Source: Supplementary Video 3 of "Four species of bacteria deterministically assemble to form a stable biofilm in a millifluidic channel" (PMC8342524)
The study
The authors grow four bacterial species together (Bacillus thuringiensis, Pseudomonas fluorescens, Kocuria varians and Rhodocyclus sp.) on the walls of a 1 mm × 1 mm PDMS and glass channel under constant medium flow (1 mL/h, 30 °C), and follow the attached community by time-lapse microscopy.

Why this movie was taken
It is an extract from the late part of a four-species recording, between 30 and 37 h after the flow was started. It is a single transmitted-light panel (20× objective, focused on the channel bottom), with no fluorescence, so the species are not colour-coded. Darker areas transmit less light; the authors use this as a measure of biomass, but the channel side wall also shades the image edge. Fields run from the channel edge towards its middle; here the edge appears to be on the left. Frames were typically taken every 10 min. No clock or scale bar is printed; the full camera field is about 430 × 330 µm. The flow direction in the image is not stated.

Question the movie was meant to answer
Does the attached biomass change during this late period, and if so how, where and how quickly?

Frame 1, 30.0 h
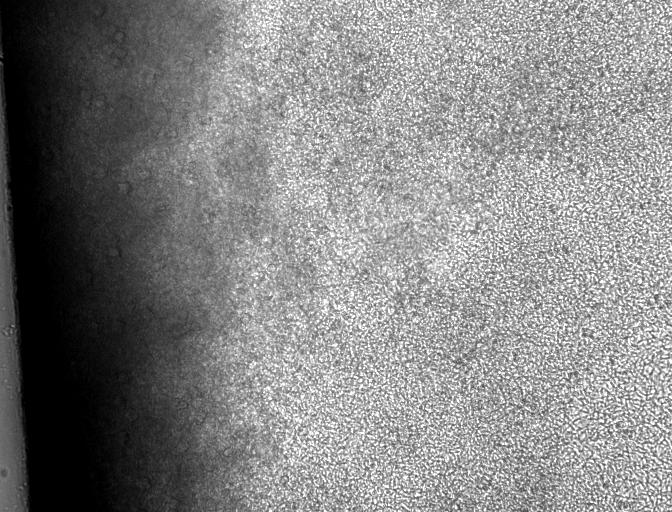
The system is a mixed biofilm of four species, held on the channel walls by adhesion and, as is typical of biofilms, by secreted matrix. Medium crosses the 1 mm² section at about 0.3 mm/s on average, so unattached cells are soon carried off and the resident community is whatever sticks. Attached biomass therefore reflects a balance: growth and attachment add to it, while erosion of single cells or detachment of whole pieces removes it. Flow supplies nutrients and oxygen but also pulls on the film. That pull is weakest in the channel corners, where biomass could be better sheltered. The recording asks whether this balance shifts between 30 and 37 h.

At 30 h the floor is already colonised: a fine, cell-scale grain covers nearly the whole field, without obvious bare gaps. The community looks uneven in thickness. Toward the channel middle it transmits much light and is probably thin, with faint denser patches, whereas beside the side wall the grain blurs into a dark zone with an irregular border. Wall shading alone should run evenly along the wall, so the border's lobes suggest thicker biomass there, though shading surely deepens the darkest strip. The species cannot be told apart, and one frame cannot separate growth from loss.

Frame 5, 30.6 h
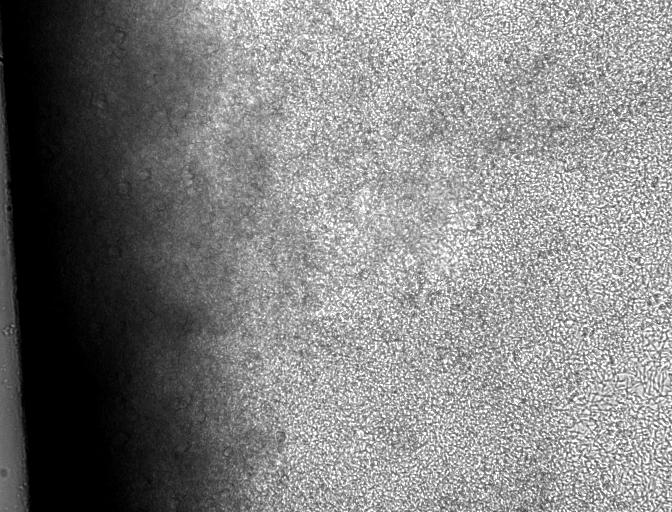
The community beside the side wall is gaining biomass, while nothing large is being lost. Over about 40 minutes the opaque zone deepens in small steps, mostly along its lower two thirds, where its border pushes lobes toward the channel middle. Near its upper end the border barely advances and may even draw back slightly. The wall's own shadow should not change, so this uneven darkening supports real thickening. The main lobes and small marks within the zone keep their places, so the film is not sliding. Division in place probably contributes, perhaps with capture of drifting cells; the slower flow expected near the wall would help retain both.

Toward the channel middle the layer stays thin and its faint denser patches shift only modestly. In its lower part, a few small smooth gaps now separate individually resolvable, elongated cells. This may be local thinning by erosion or cell rearrangement, but a slight focus change could also sharpen them, and shape alone does not identify the species.

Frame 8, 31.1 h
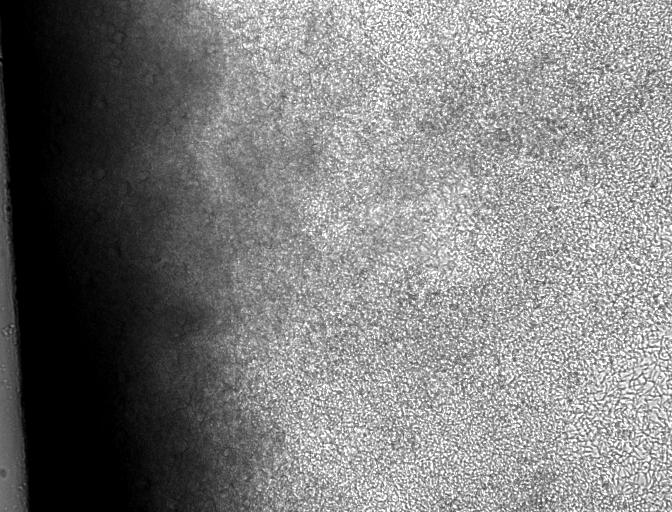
The community beside the side wall keeps gaining biomass, now at its upper end too, where the border had hardly moved before: the opaque zone has deepened and edged toward the channel middle over half an hour. The established lobes stay put, consistent with growth or capture on an anchored film rather than sliding.

Just beyond this front, biomass is less settled. A blurred dense patch is conspicuous at 30.9 h but has largely faded ten minutes later, when another darkens nearer the upper end. Division cannot account for such quick turnover, so these are probably loosely held aggregates or flexible film above the floor, being displaced, shed or recaptured by flow.

Farther toward the middle, the lower part of the thin layer opens further, with elongated cells now outlined in a wider meshwork of gaps. Its local spread favours real loosening or cell loss, although uneven focus could contribute. Gain near the wall thus coexists with possible thinning toward the middle, without large-scale detachment.

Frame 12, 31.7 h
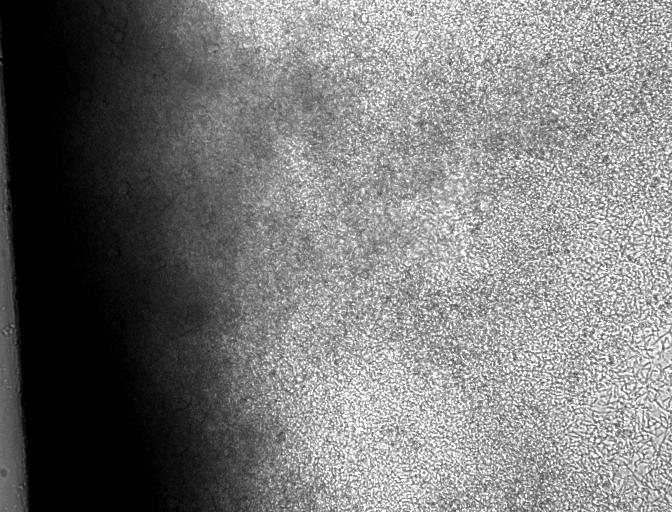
The community next to the wall keeps thickening. Its most opaque zone widens gradually by roughly 10 µm, most clearly in its lower half, while the cell-free strip behind the wall stays about equally bright, so dimmer lighting is not the cause. This steady advance fits division in an anchored film, perhaps with capture of passing cells.

The upper front is being rearranged rather than simply extended. Its sharp border softens and lightens in places, while the dense patch beyond it breaks up over successive frames: part clears, and another part darkens nearer the upper end. Loosely held biomass is probably shifting above the floor, with some possibly shed.

Toward the middle, the floor layer loosens further: gaps enlarge and spread upward, crossed by slender rods. Their shape argues against Kocuria, a coccus, but does not separate the other species. Continued local widening strengthens the case for real cell loss or rearrangement over a focus effect. No large piece visibly detaches.

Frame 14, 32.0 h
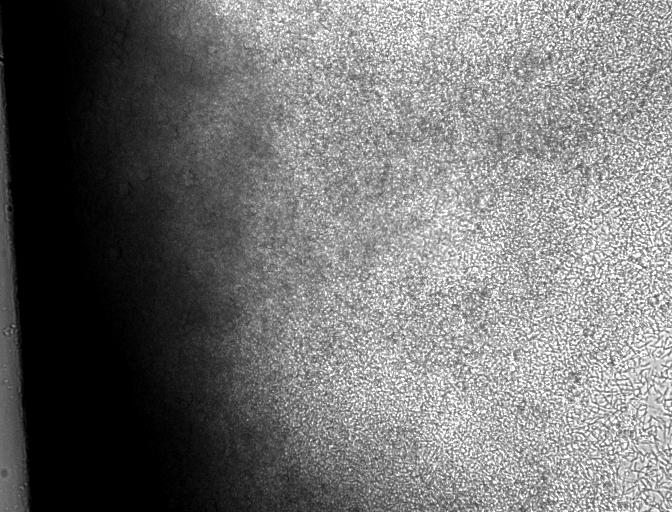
The wall-side community keeps accumulating biomass along its whole length, but much of this arrives in one step. Over the first ten minutes its dense front advances only about 2 to 3 µm, as expected of growth in an anchored film. In the next ten its darkest part widens by roughly 5 to 10 µm, and near the lower end a broad shade spreads well over 100 µm beyond the front toward the channel middle, dimming floor that had transmitted light well. That spread is too fast for division, so captured or drifting aggregates, or loose film moving in from beyond the field, probably account for it. The cell-free strip behind the wall stays about equally bright.

At the upper front, the bright notch between dense patches fills in while the outer patch clears, leaving a smoother border. Loose biomass may have been drawn against the film or shed; the frames cannot distinguish these.

Toward the middle, gaps near the far margin enlarge into smooth clearings, but some of the meshwork beside them closes again. That refines the earlier reading of simple spreading loss: rods are probably also shifting and resettling on the floor. No large piece visibly detaches.

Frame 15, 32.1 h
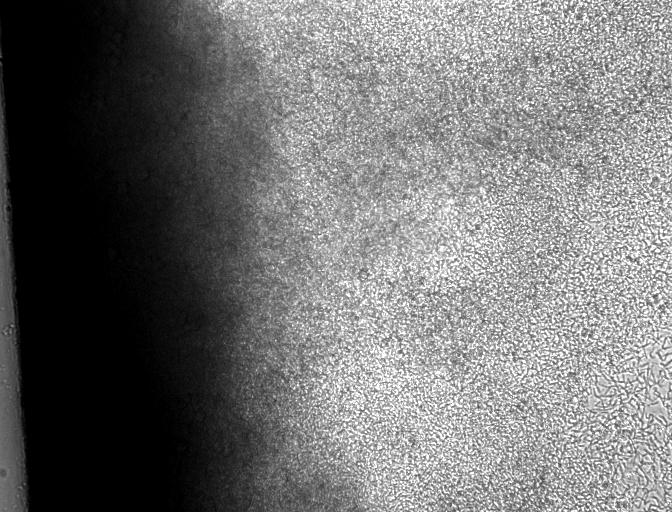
The wall-side community gets denser, while its outer fringe loosens near the lower end. In about ten minutes the dense film darkens and its darkest part reaches 10 to 20 µm farther from the wall in its upper and middle parts, while the cell-free strip behind the wall keeps its brightness. Growth probably contributes, but so much darkening in less than a typical division time suggests that loose biomass is also being packed against, or captured by, the anchored film.

Near the lower end, the broad shade that had spread over the floor draws back, so most of the floor beneath it transmits light again. What remains is a compact dense patch at the lower margin with a sharp outer edge, nearer the wall than the former limit of the shade. The spread at 32.0 h was therefore mostly loose, mobile biomass rather than lasting growth. Whether the rest was gathered into this patch or shed cannot be told.

In the thin floor layer, smooth clearings open among the rods farther toward the wall than before, so local loosening resumes after the partial closure. No large piece visibly detaches.

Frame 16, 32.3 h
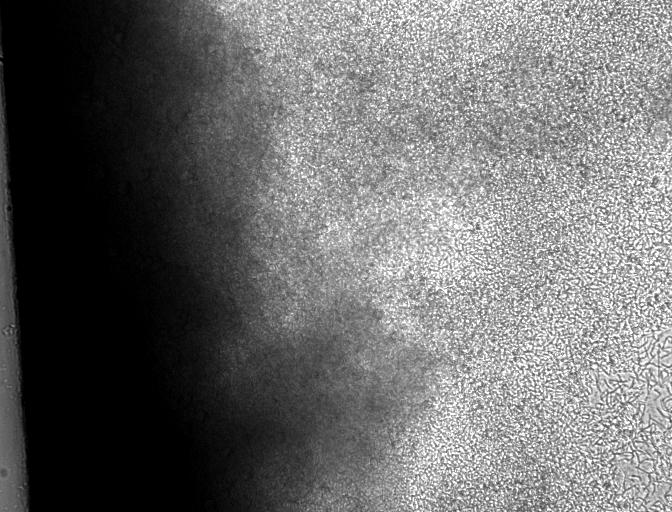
The community has abruptly gained a broad mass of biomass on its lower front: within about ten minutes a dense lobe spreads roughly 100 µm from the wall-side film toward the channel middle, mostly over floor that had transmitted light well. Earlier steady gains were about 10 µm in 20 to 30 minutes, so division cannot explain this jump. A cohesive piece of film or large aggregate has probably arrived with the flow and lodged, or a loose flap has swung across. The cell grain beneath it blurs, suggesting that it lies above the floor layer. The small patch at the lower margin can no longer be told apart from the base of the lobe, so it may have been the leading part of the same loose mass, though its path is not visible.

Farther up, the film's dense front holds the ground it gained by 32.1 h. Only at its extreme upper end does the film transmit slightly more light, while its middle stretch darkens further. Toward the middle, clearings among the rods widen further. Whether the new lobe anchors remains open.

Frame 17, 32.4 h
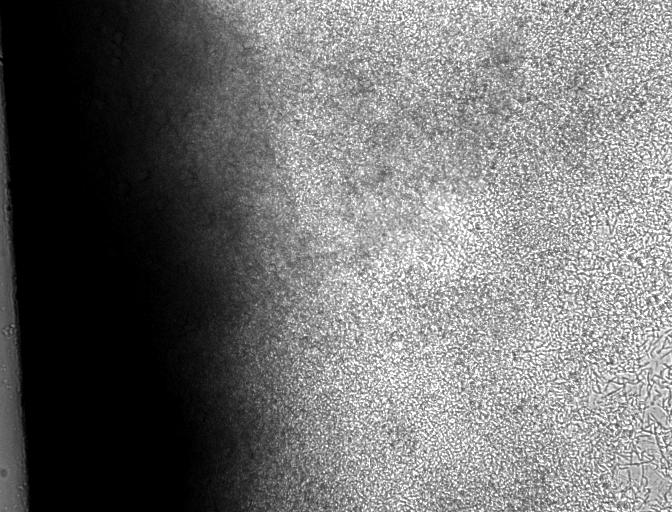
The community has lost the lobe it gained ten minutes earlier, so that mass never anchored. Flow has probably carried it off or swung it back toward the wall, and one frame per ten minutes cannot tell which. The cells beneath it resolve again as a continuous, sharp grain with no new bare scar, which supports the idea that the lobe hung above the floor layer and did not peel the attached cells away. The 32.3 h "gain" was therefore a transient visit, not accumulation.

The most opaque wall-side film stays about as wide as before, so it was not torn out with the lobe. Its upper edge is softer, and faint dense patches have shifted or appeared farther toward the middle, so loose biomass is still moving overhead.

Near the far margin, rods stand farther apart, with larger smooth clearings between them. This continued local opening, away from the lobe, favours ongoing loss or rearrangement of floor cells.

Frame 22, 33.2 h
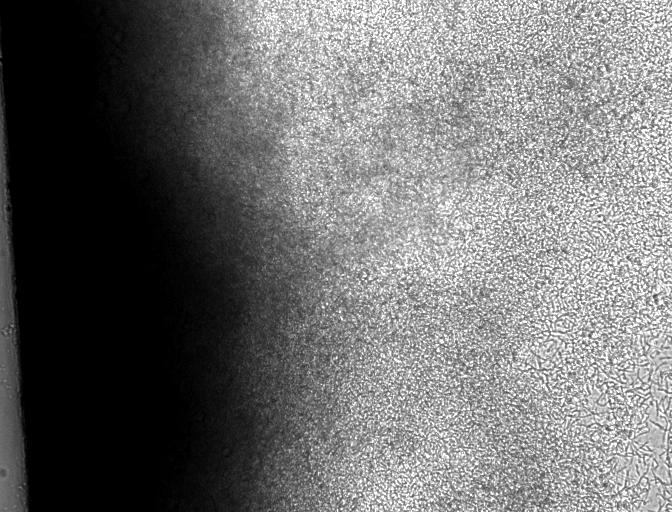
The wall-side community regains a slow net gain after the lobe's transient visit, but not steadily. Over about 50 minutes its densest film widens by roughly 10 µm in the middle and somewhat less lower down, while the shaded fringe there reaches up to 20 µm farther over the floor; the upper stretch ends where it began. On the way the upper and middle parts first advance, then draw back by 15 to 30 µm within ten minutes, then advance again. Cells cannot divide and disappear that fast, so the fluctuation probably reflects loose film or aggregates lifting, swinging or passing over an anchored base that grows more slowly. Nothing like the 32.3 h lobe returns.

Faint dense patches beyond the upper front soften and shift slightly, fitting mobile material above the floor.

In the thin floor layer, rods now separate in a small new patch closer to the wall, while some clearings near the far margin are partly reoccupied by rods and others persist. Attached cells are therefore being rearranged as well as possibly lost. No large piece visibly detaches.

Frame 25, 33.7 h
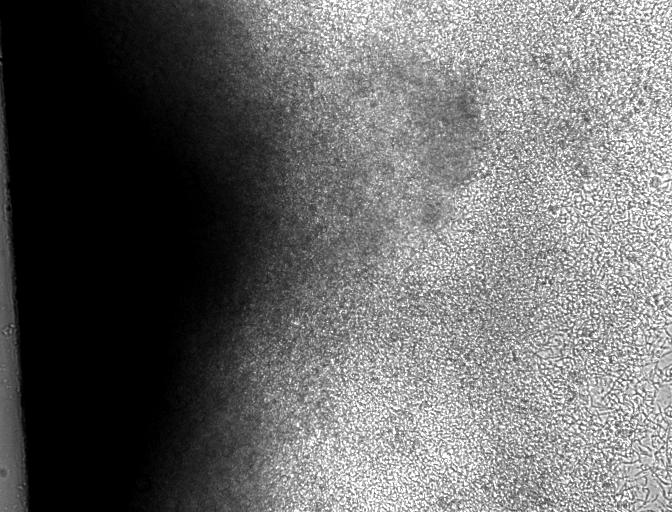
The wall-side community first thickens, then redistributes its biomass along the wall. For about 20 minutes its middle stretch advances by some 10 to 15 µm, with little change above and below, fast enough that capture or loose film probably adds to growth. Then, within about ten minutes, its upper stretch pushes roughly 20 to 35 µm toward the channel middle, while the lower stretch draws back by a similar amount and floor beside it transmits more light; the broadest bulge now lies nearer the upper end. Division is too slow for this paired gain and loss. Part of the film has probably been displaced along the wall by flow, although shedding below and capture above could look the same. Some of the film's dense bulk is therefore mobile too.

Beyond the upper front, a dense patch with a sharp outer edge appears by 33.3 h and holds its place until 33.7 h, so it is probably tethered or lodged. A smaller patch nearby is seen only at 33.5 h, fitting a passing or swinging aggregate.

Near the far margin, rods partly refill the clearings, so loss there is not one-way.

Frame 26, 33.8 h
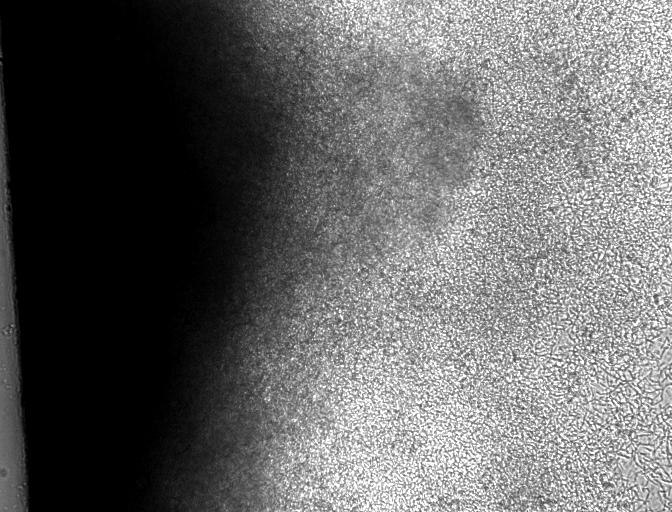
The wall-side community keeps building up toward its upper end. In ten minutes the film there turns much more opaque, and its darkest part reaches roughly 25 µm farther toward the channel middle, continuing the shift along the wall. This time no matching retreat is visible: the middle and lower fronts stay within a few micrometres of where they were, the lower one very slightly farther out. Such a local gain cannot come from division. Flow has probably pushed soft, deformable film into this stretch, either from the blackest part of the bulge, where losses would not show, or from beyond the field; capture of passing aggregates remains possible.

The tethered or lodged patch beyond the upper front keeps its place, but its edge softens and the small dense spot beneath it fades. It is probably flexing or losing loose material while its attachment holds.

Near the far margin, rods and clearings change little, so the overhead rearrangement is not visibly disturbing the floor cells there.

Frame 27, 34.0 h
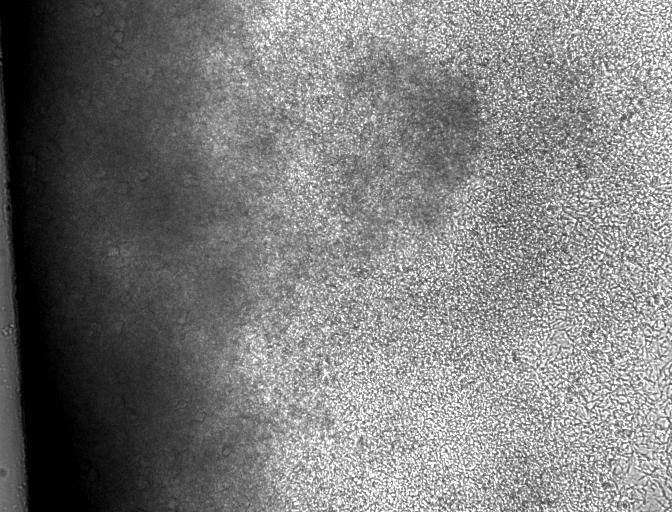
The wall-side community has sloughed: in ten minutes or less it lost most of its dense biomass along the whole visible wall. The opaque zone, which reached more than 100 µm from the wall, shrinks to a strip of roughly 20 to 40 µm, while the cell-free strip behind the wall keeps its brightness. Hours of net gain are thus undone in one interval, too abruptly for gradual cell-by-cell erosion. Flow probably tore away a cohesive mass, which would leave the field within seconds. As film thickens, drag rises and its starved base may weaken, but neither is visible here.

A grainy, patchy, semi-transparent layer remains to about 100 µm from the wall and lets through about as much light as the film did at 30.0 h. Failure therefore probably occurred within the film, or biomass on the side wall or ceiling left while floor cells stayed. The outer dense patch holds its place, so it did not depend on the lost mass. A faint new shade lies over the floor beyond it, with cells still resolved beneath, so some loose material probably hangs overhead. The shifts since 33.5 h may have been loosening before failure. Far-margin rods stay attached, with some clearings partly refilled.

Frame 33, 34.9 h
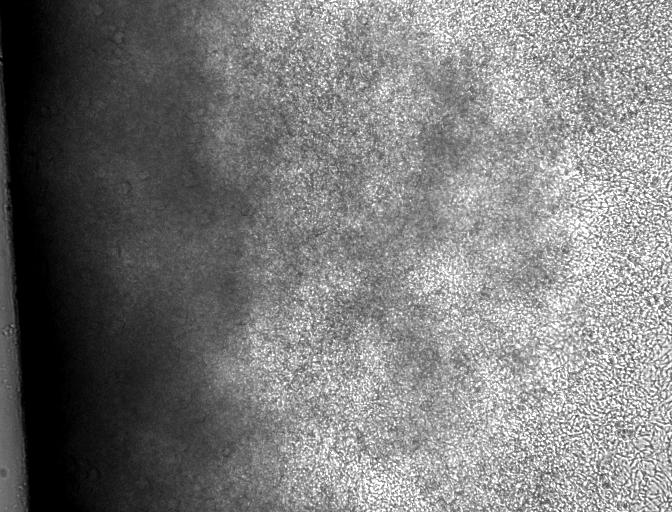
The community first recovers slowly from the slough, then abruptly spreads a thin, patchy sheet of biomass toward the channel middle. Until 34.6 h the wall-side remnant darkens, and its densest part widens by roughly 10 to 20 µm in the middle and lower stretches but less near the upper end, consistent with regrowth of surviving cells plus some capture. A faint shade over the floor beyond the outer patch retreats toward the upper end and deepens there, so loose material probably still drifts above the attached cells.

Then, within ten minutes, mottled biomass covers floor roughly 60 µm beyond the outer patch and over 100 µm beyond the old front lower down, while the lower wall-side film loses about 10 µm of its new dense width. The spread is too fast for division: a sheet tethered to the wall-side film may have unfolded, or film from upstream or another wall lodged here. Unlike the 32.3 h lobe, it persists into the next frame, though its dense patches rearrange, so it is held but soft.

The outer patch fragments as the sheet appears, so its attachment was weaker than it seemed. Near the far margin, rods now largely refill the clearings.

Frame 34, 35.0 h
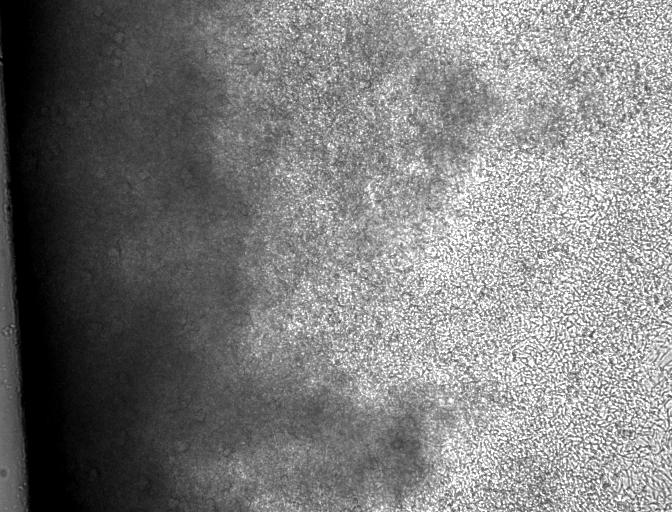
The community is pulling its newly arrived sheet apart: within ten minutes it clears from the middle of the field while a dense lobe forms lower down. The sheet's outer limit draws back roughly 80 µm toward the wall, and floor cells there resolve again as a continuous, sharp grain without a bare scar, so the sheet was probably lying over them, not rooted among them. Meanwhile the lobe reaches more than 100 µm from the wall-side film over floor that was only lightly shaded, too fast for division. The wall-side film just above the lobe transmits more light as the lobe forms, its densest part narrowing by 5 to 10 µm. Flow may therefore have drawn the lobe partly from this film or gathered the sheet into it, or part was shed while a separate piece lodged; its path is not visible.

Near the upper end, a dense patch stays close to its former place and becomes more compact, so some of the sheet is still held. "Held but soft" was therefore too generous for the rest. Far-margin rods mostly remain in place.

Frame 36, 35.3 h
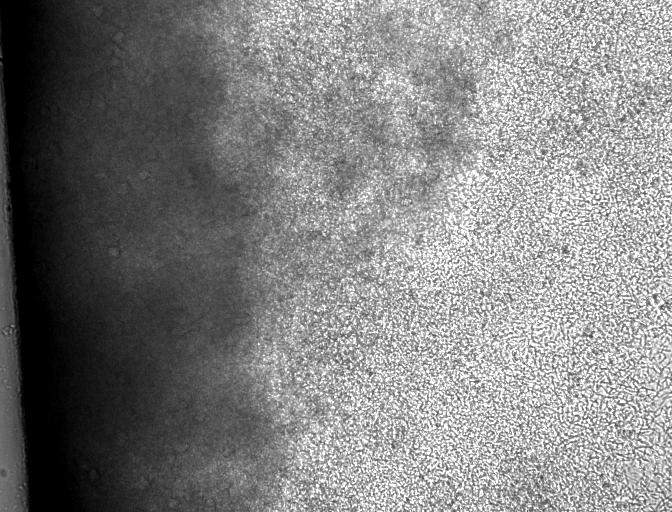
The community fails to keep its new lower lobe. Within ten minutes the lobe clears from roughly 100 µm of floor, and the cells beneath resolve again as a continuous grain with no bare scar. Like the 32.3 h lobe, it was therefore probably loose film lying over the floor cells, not growth among them. As the lobe vanishes, the wall-side film just above its base becomes denser again, while the film at the lower end, where the lobe joined, transmits more light. Flow may have folded part of the lobe back against the middle of the film and shed the rest, though the path between frames is not visible.

Near the upper end, the remaining sheet stays mottled and its outer dense patch persists, while fainter material beyond it mostly clears. The patch elongates and softens rather than moving away, so it is probably tethered but deformable. Rod-bounded clearings at the far margin change only slightly. Net gain is thus small and confined mainly to the middle of the wall-side film.

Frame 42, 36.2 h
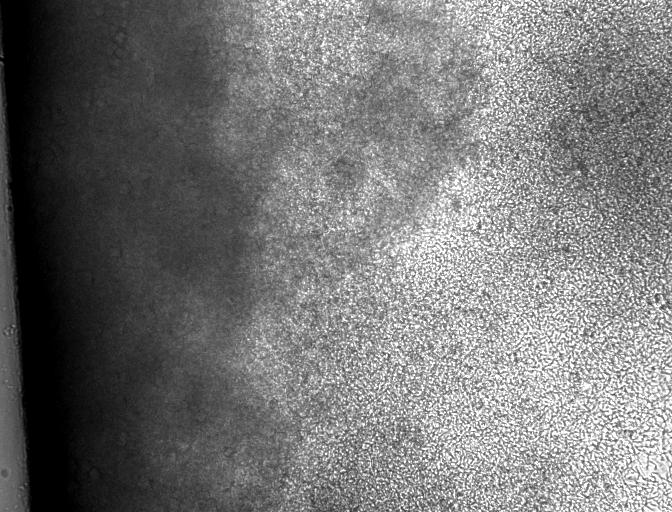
The community now has loose biomass swaying over the channel middle, while its attached parts change slowly. A diffuse shade reaches the lower margin by 35.5 h, broadens ten minutes later, then thins and shifts along the far margin, ending near the upper end at 36.2 h, when a fainter shade has appeared at the lower margin. The floor rods stay resolved beneath it, unlike the cells blurred under the earlier lobes, so the biomass is probably well above the focal plane, perhaps as a streamer or flap from the ceiling or another wall. Division cannot explain such wandering, and the shading should not count as floor growth.

The upper sheet keeps its outer limit for almost an hour while its dense patches rearrange inside, so it is now better anchored than when it arrived, though still soft. The wall-side film darkens and evens out in its upper and middle stretches, fitting growth plus capture, but a paler notch opens farther down, probably through displacement or local loss. Far-margin rods stay attached around a few small clearings. No large attached piece is lost.

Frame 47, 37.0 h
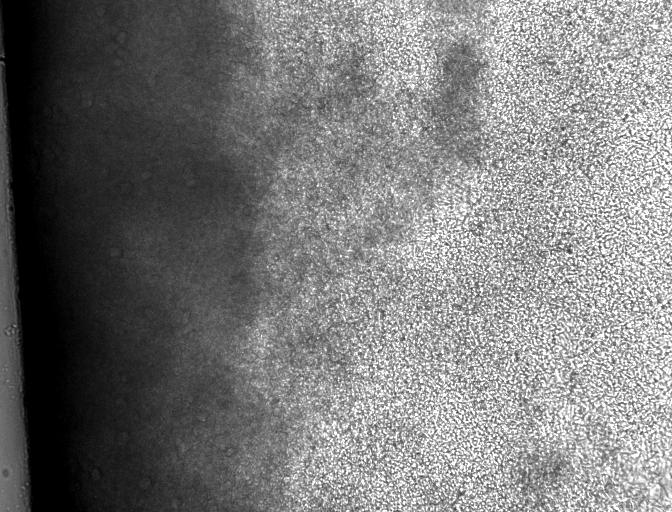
The community keeps its wall-side film but cannot hold its outer sheet intact. The sheet keeps its outer limit until 36.7 h; within the next ten minutes its outer part opens up, leaving a dense strand roughly 30 µm wide at the former edge, with floor cells resolved behind it. The strand persists at 37.0 h, so flow has probably gathered or rolled soft film around a remaining tether, with some possibly shed. "Better anchored" was therefore true of only part of the sheet.

The swaying shade over the channel middle withdraws past the upper end by about 36.7 h, exposing undisturbed floor cells. Lower down, a thin lobe reaches over the floor at 36.4 h; ten minutes later a straight-edged band runs from the lower film up to the sheet instead, and by 36.7 h it has mostly cleared. The lobe was probably swept into this band. A small dense patch near the lower far margin appears at 37.0 h.

The wall-side film darkens along its length. Even so, three hours after the slough its darkest part has widened by only about 3 to 30 µm, most in the middle, and the film is about as dense as at 30.0 h. Regrowth plus recapture have restored only a small part of the loss.

